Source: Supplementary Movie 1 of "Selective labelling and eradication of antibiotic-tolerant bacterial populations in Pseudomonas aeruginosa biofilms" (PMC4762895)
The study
The authors grow P. aeruginosa biofilms in flow chambers, expose them to the antibiotic colistin, and use live confocal imaging, proteomics and mutants to study how biofilm cells respond to it.

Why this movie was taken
It is part of the basic description of a wild-type PAO1 biofilm under colistin. The biofilm was 72 h old and received minimal medium with 10 µg/ml colistin. Cells carry GFP (green); propidium iodide (red) enters cells with damaged membranes and marks them as dead. Overlap of the two looks yellow; the authors read green as live and red or yellow as dead. Single panel, top view, confocal microscopy. Medium flow in these experiments is described as running from the top of the image. It covers 2 to 20 h of colistin treatment; no clock is printed, the frame interval is not stated, and the file holds only about 5 distinct images. Scale bar 10 µm.

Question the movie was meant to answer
Do the green and red signals in the biofilm change during colistin treatment, and if so, where and when?

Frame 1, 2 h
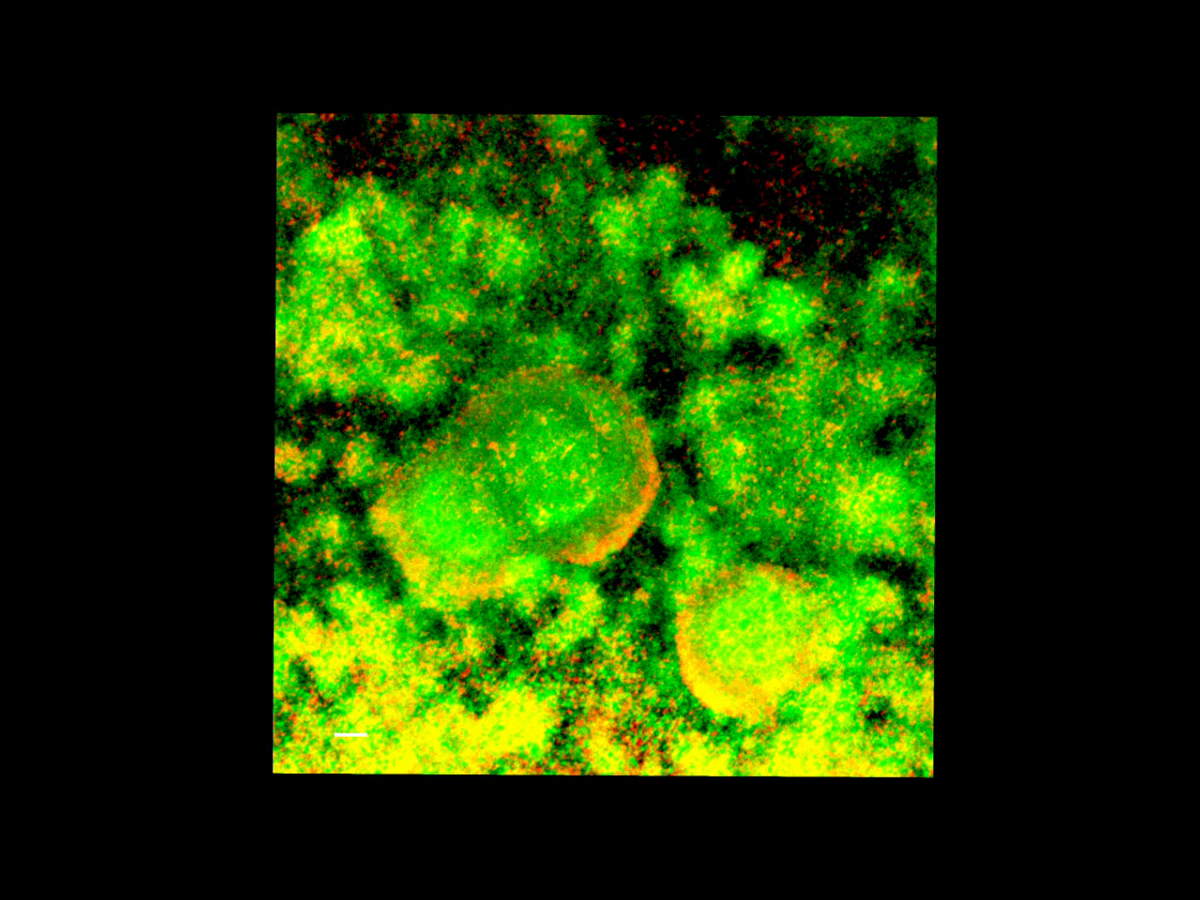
This is a 72 h wild-type P. aeruginosa biofilm, in which GFP-carrying cells, held together by a self-made matrix of polysaccharide, protein and extracellular DNA, have built a patchy carpet and two dense microcolonies: a round one about 45 µm across and a two-lobed one roughly 90 µm long, whose main lobe is about 60 µm wide. Nutrients and oxygen arrive with the flowing medium, and in such biofilms cells at the exposed surface are typically more active than those buried inside. Colistin is a cationic peptide that binds lipopolysaccharide and disrupts the outer and then inner membrane; propidium iodide enters once that barrier fails. The experiment asks which cells lose integrity, where, and whether any persist.

At 2 h the population is already mixed. Both microcolonies keep GFP-dominated interiors inside a propidium-iodide-rich rim, strongest on parts of their downstream edges, though the smaller one's centre already carries several times more dye. The paper's side view of this field shows dye outweighing GFP in the large dome's outermost layer, so damage probably began in the outer cells the drug reaches first. The downstream carpet carries both signals heavily, whereas many upstream clusters remain mainly GFP-positive, and sparse propidium-iodide-only cells dot the upstream gaps. Overlap may mean permeabilised cells that still retain GFP, or live and dead cells stacked in depth; extracellular DNA could also bind the dye. Without a pre-treatment frame, colistin's share of this damage cannot be separated from death already present.

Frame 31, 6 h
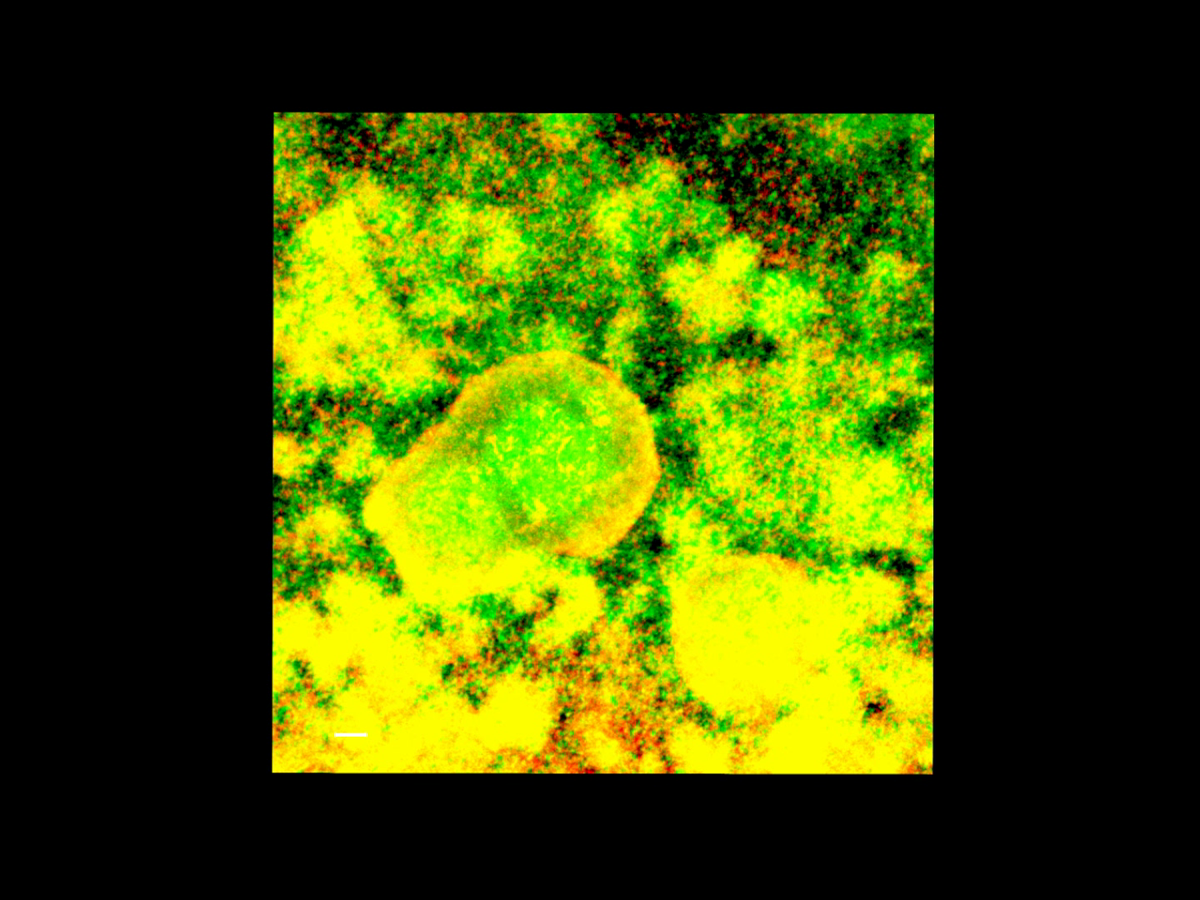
Membrane failure has spread through most of the biofilm over these four hours, while GFP signal has also risen. Propidium iodide now overlaps GFP across the downstream carpet and in many upstream clusters that were mainly GFP-positive. The smaller microcolony has turned almost uniformly double-positive, while the larger one now has a nearly complete damaged rim, including its upstream side, and its lower lobe is filling in. GFP brightens in most structures, including the colony centres, the dim band inside the large rim, the thin carpet and sparse gaps, even where little dye entered. Cells may have accumulated or matured GFP before losing integrity, but a rise this widespread could also be a change in imaging or display. Either way, many cells are probably leaky enough to admit propidium iodide yet still hold the much larger GFP.

The larger colony's centre remains GFP-rich with scattered double-positive patches. The side view of this field shows a dye-biased outer layer on the dome with relatively more GFP beneath, so the GFP-rich centre seen from above is mostly the colony's interior. Free diffusion over tens of micrometres should take minutes, so this delay suggests colistin binding to cells and matrix, or differences in cell state such as lipopolysaccharide modification, known from other work to confer tolerance.

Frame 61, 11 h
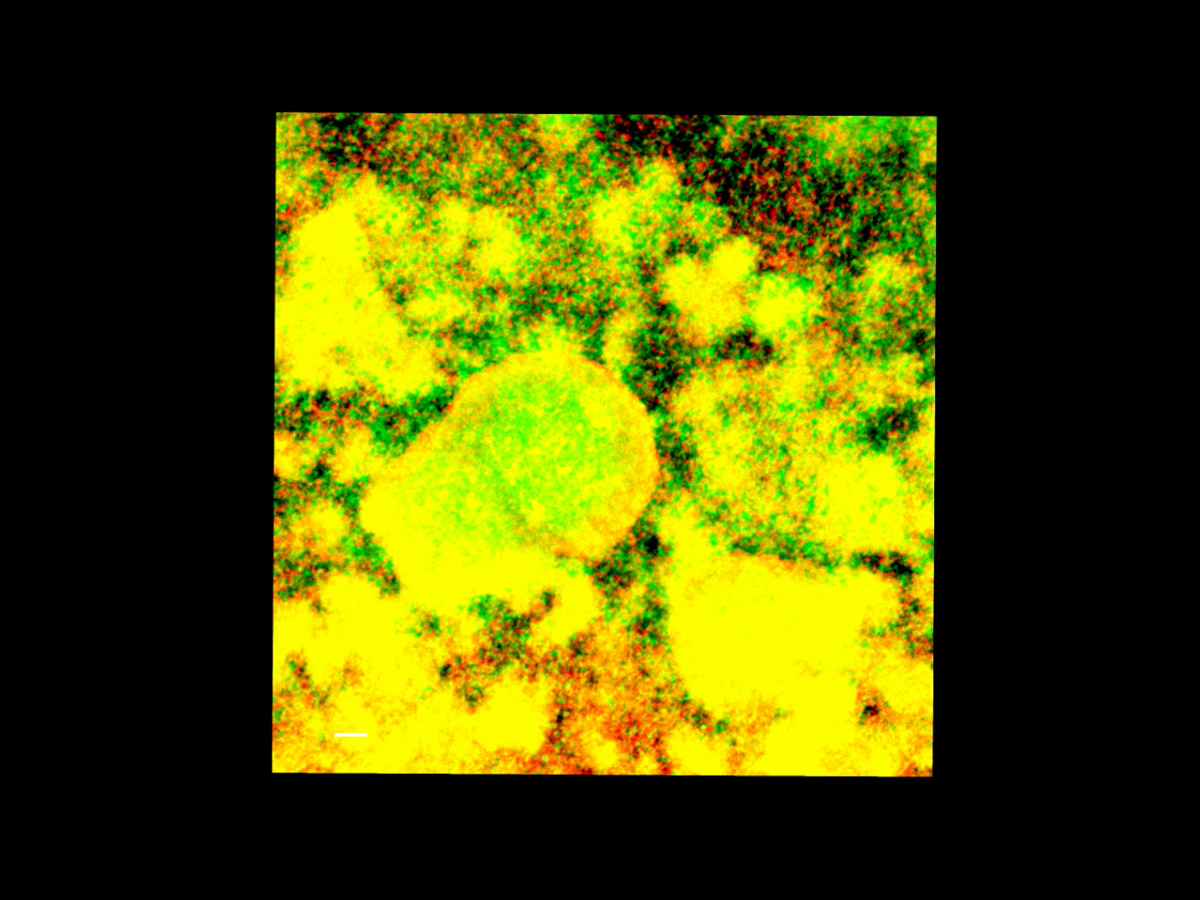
Membrane failure keeps advancing, now mostly into the cells that had lagged. The large upstream cluster, still speckled with GFP-only cells at 6 h, is almost uniformly double-positive, and more of the sparse cells between upstream clusters carry propidium iodide. In the large microcolony, the damaged rim has merged with a broader double-positive zone. Its centre is still the most GFP-rich part of the colony, but propidium iodide now runs through it more evenly, so its protection looks more like delay than exclusion of the drug, at least for many cells.

The dim band inside the rim has brightened in both signals, continuing its earlier rise, while GFP across the field as a whole has nearly levelled off. Dye entry alone would not raise GFP, so cells there may have accumulated or matured more GFP. GFP needs oxygen to mature (PMC10623331), so better oxygen supply once neighbouring cells stop respiring is one possible reason, though nothing here reports oxygen. Colony outlines barely change, suggesting that the matrix holds damaged cells in place. No GFP-only population is visibly expanding; surviving cells could be hidden among the overlapping signals.

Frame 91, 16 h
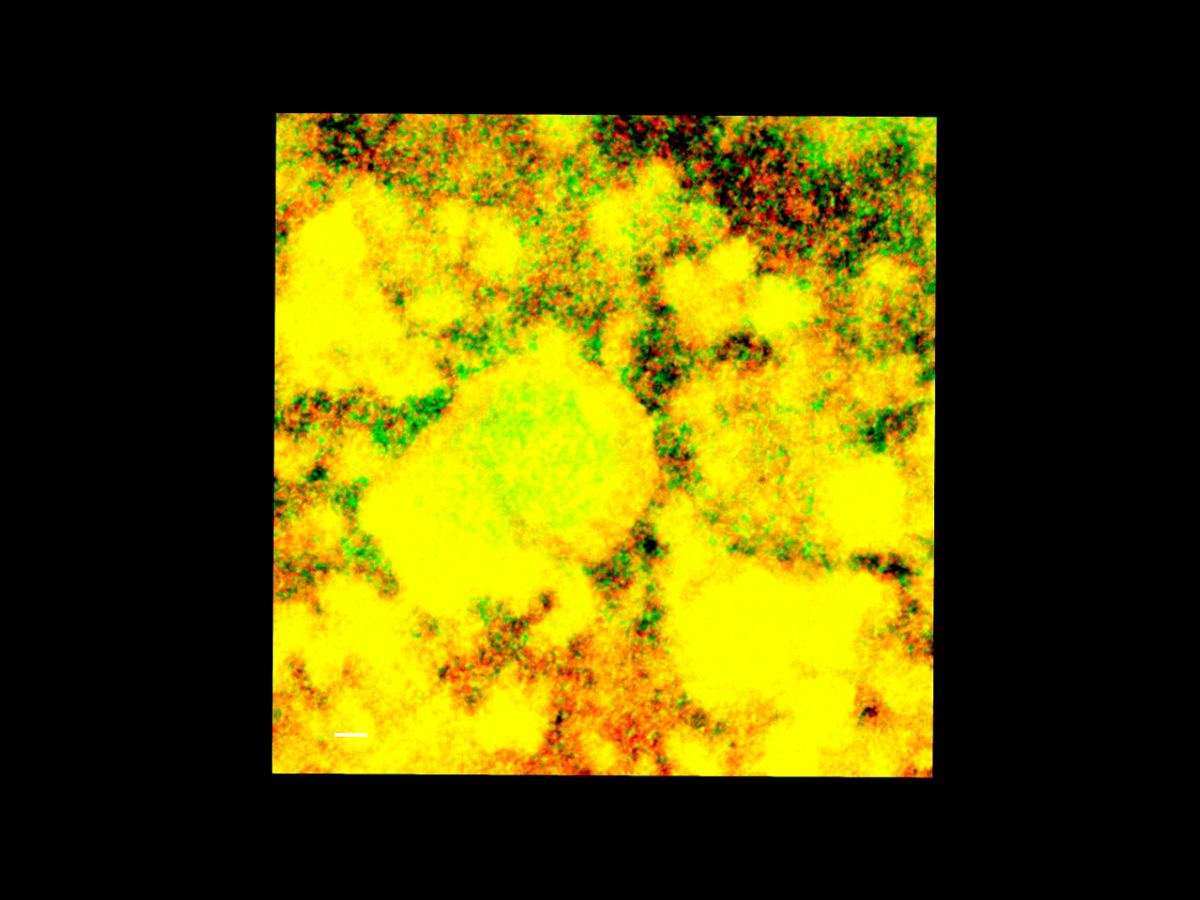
Membrane failure is now catching up in the thinner biofilm that had kept the most GFP-only cells. In the carpet beside and upstream of the large microcolony, and along the fringes of the small clusters there, cells that were still mainly GFP-positive at 11 h have become double-positive, and much of this carpet now leans toward propidium iodide. More dye entry would produce that shift, as would GFP leaking from damaged cells.

The large microcolony's centre also takes on more propidium iodide, and its GFP-rich zone shrinks and pales, supporting delay rather than lasting exclusion. Its rim stays dye-biased and GFP there hardly changes; it stands out less because the colony inside is catching up and dye at the rim is near the display ceiling. The rim therefore gives no sign of surviving cells gathering over the damaged surface.

GFP-only cells persist mainly in sparse gaps, including a strip against the large microcolony's upstream edge, without clear expansion, so whether they are tolerant or merely late remains open.

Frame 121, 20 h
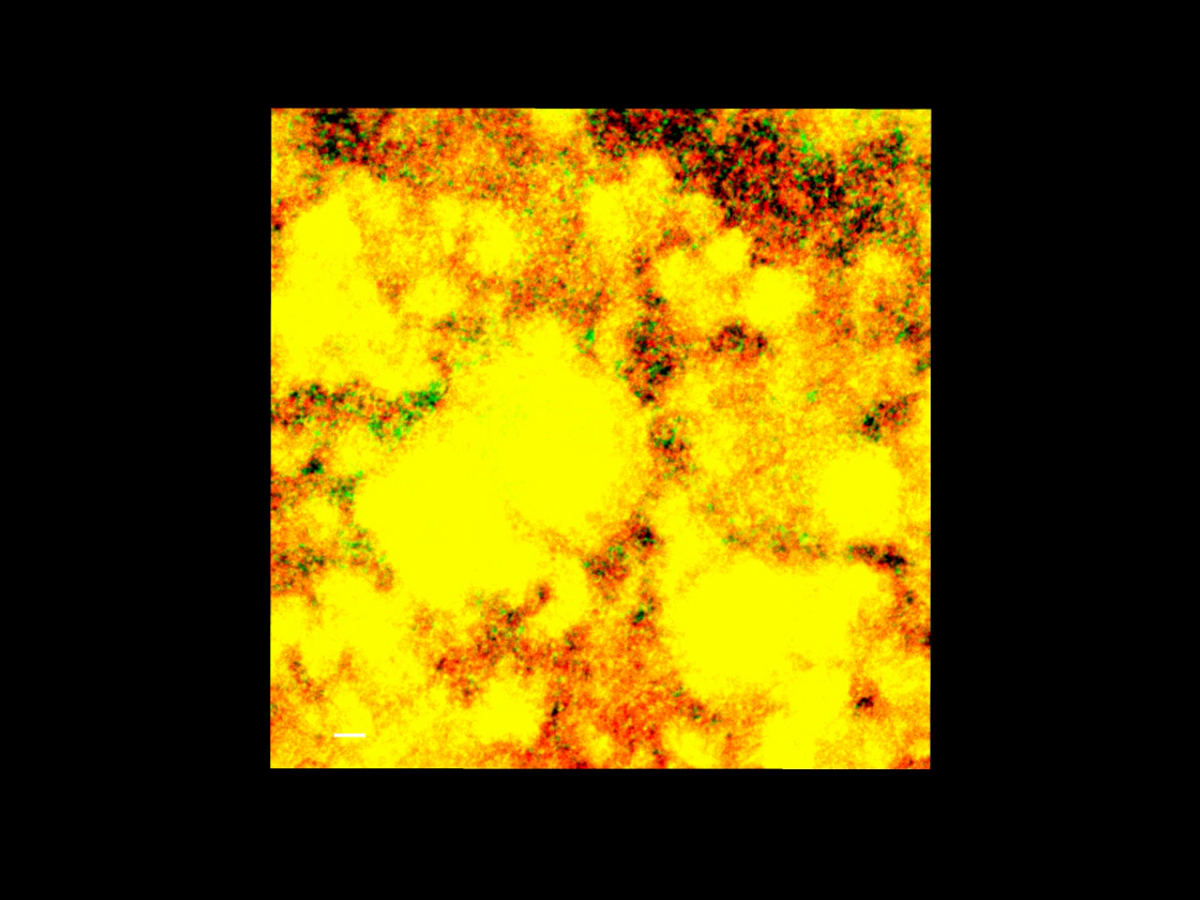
Membrane failure now reaches the last large protected region: the big microcolony's centre, still slightly GFP-rich at 16 h, has become almost uniformly double-positive. Propidium iodide rose there without obvious GFP loss, so leaky cells probably still hold GFP, though both signals are at the display ceiling and could hide survivors. This favours delay over lasting protection for most centre cells.

Sparse cells between clusters follow a different course. Many gaps and colony fringes shift from GFP-positive to propidium-iodide-dominated, and GFP itself falls modestly in the upstream gaps, pointing to leakage, lysis or detachment of cells as well as dye entry. The side view of this field shows GFP also falling in the dome's outermost layer, so exposed cells may be losing their contents. Most cells my last note left as "tolerant or merely late" were therefore probably late.

Few GFP-only cells remain. They are most concentrated in the strip beside the big microcolony's upstream edge, with others scattered through the upstream gaps, and one tiny carpet group near that edge has stayed in place since at least 16 h. The microcolony rim gains no GFP-only layer. Through 20 h, no recovering population is visible.

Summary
The wild-type biofilm lost membrane integrity progressively, at different rates in different places. Colistin binds lipopolysaccharide and disrupts both membranes, and propidium iodide then enters and binds nucleic acid. Times are approximate.

At 2 h, damage marked the microcolony rims and the downstream carpet, while many upstream clusters and the colony centres were GFP-dominated. By 6 h, GFP had brightened across the field, the smaller microcolony was almost uniformly double-positive, and the larger, two-lobed one (about 90 µm long) had a nearly complete damaged rim. Its centre gained dye at every step and matched its surroundings by 20 h. Thin carpet and sparse cells between clusters also shifted late, many ending dye-dominated.

Colony outlines hardly changed, so the matrix probably held damaged cells in place. Delayed drug action and differences in cell state could both explain the lag, and overlap at the display ceiling could hide survivors.

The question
Yes, both signals change, but the movie answers only partly. Propidium iodide rises throughout, most strongly between 2 and 6 h, then in remaining upstream clusters by 11 h, thin carpet by 16 h, and the large colony's centre and loose cells by 20 h. The share of GFP-only area shrinks in every interval. GFP rises almost everywhere between 2 and 6 h, perhaps partly through imaging or display, then is nearly level overall; it keeps rising in the large colony's dim band and falls in upstream gaps by 20 h.

On the authors' reading, most visible biofilm is dead by 20 h, with a few GFP-only cells left. Their companion movie of the same field, 24 to 34 h, shows GFP-only cells thickening into clumps against the large colony's upstream edge, beside the strip where GFP-only cells were most concentrated at 20 h. Descent from those cells is plausible but not tracked. Saturation and the lack of an untreated or pre-treatment frame prevent counting survivors or assigning all damage to colistin.

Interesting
First, the smaller microcolony (about 45 µm) turned double-positive by 6 h, but the larger one's roughly 60 µm main lobe needed until 20 h. Simple diffusion across these widths would predict less than a twofold difference, so binding, matrix or cell state may matter. Confidence is moderate, since the small colony was already ahead at 2 h and the large one stands taller in side view. Labelled colistin, z-resolved intensities and a lipopolysaccharide-modification reporter would test this.

Second, damage appeared in the colonies' outer layer before their centre. In an earlier flow-cell study, colistin instead killed low-activity interior cells (PMC7481396). A higher colistin dose was used there, with other differences in design, so the contrast may reflect treatment, biofilm age or time of viewing. The downstream carpet was also damaged before many upstream clusters, although drug arrives from upstream; local physiology, thickness or earlier death could explain it. Pre-treatment imaging and reversed flow would help.

Third, GFP rose in the large colony's dim band while dye accumulated, but fell among loose upstream cells and, in side view, at the dome's surface. Packed cells may retain or mature GFP; exposed cells may leak, lyse or detach. Confidence is low because display could contribute. Unsaturated z-stacks, single-cell tracking and regrowth of sorted double-positive cells would distinguish these.

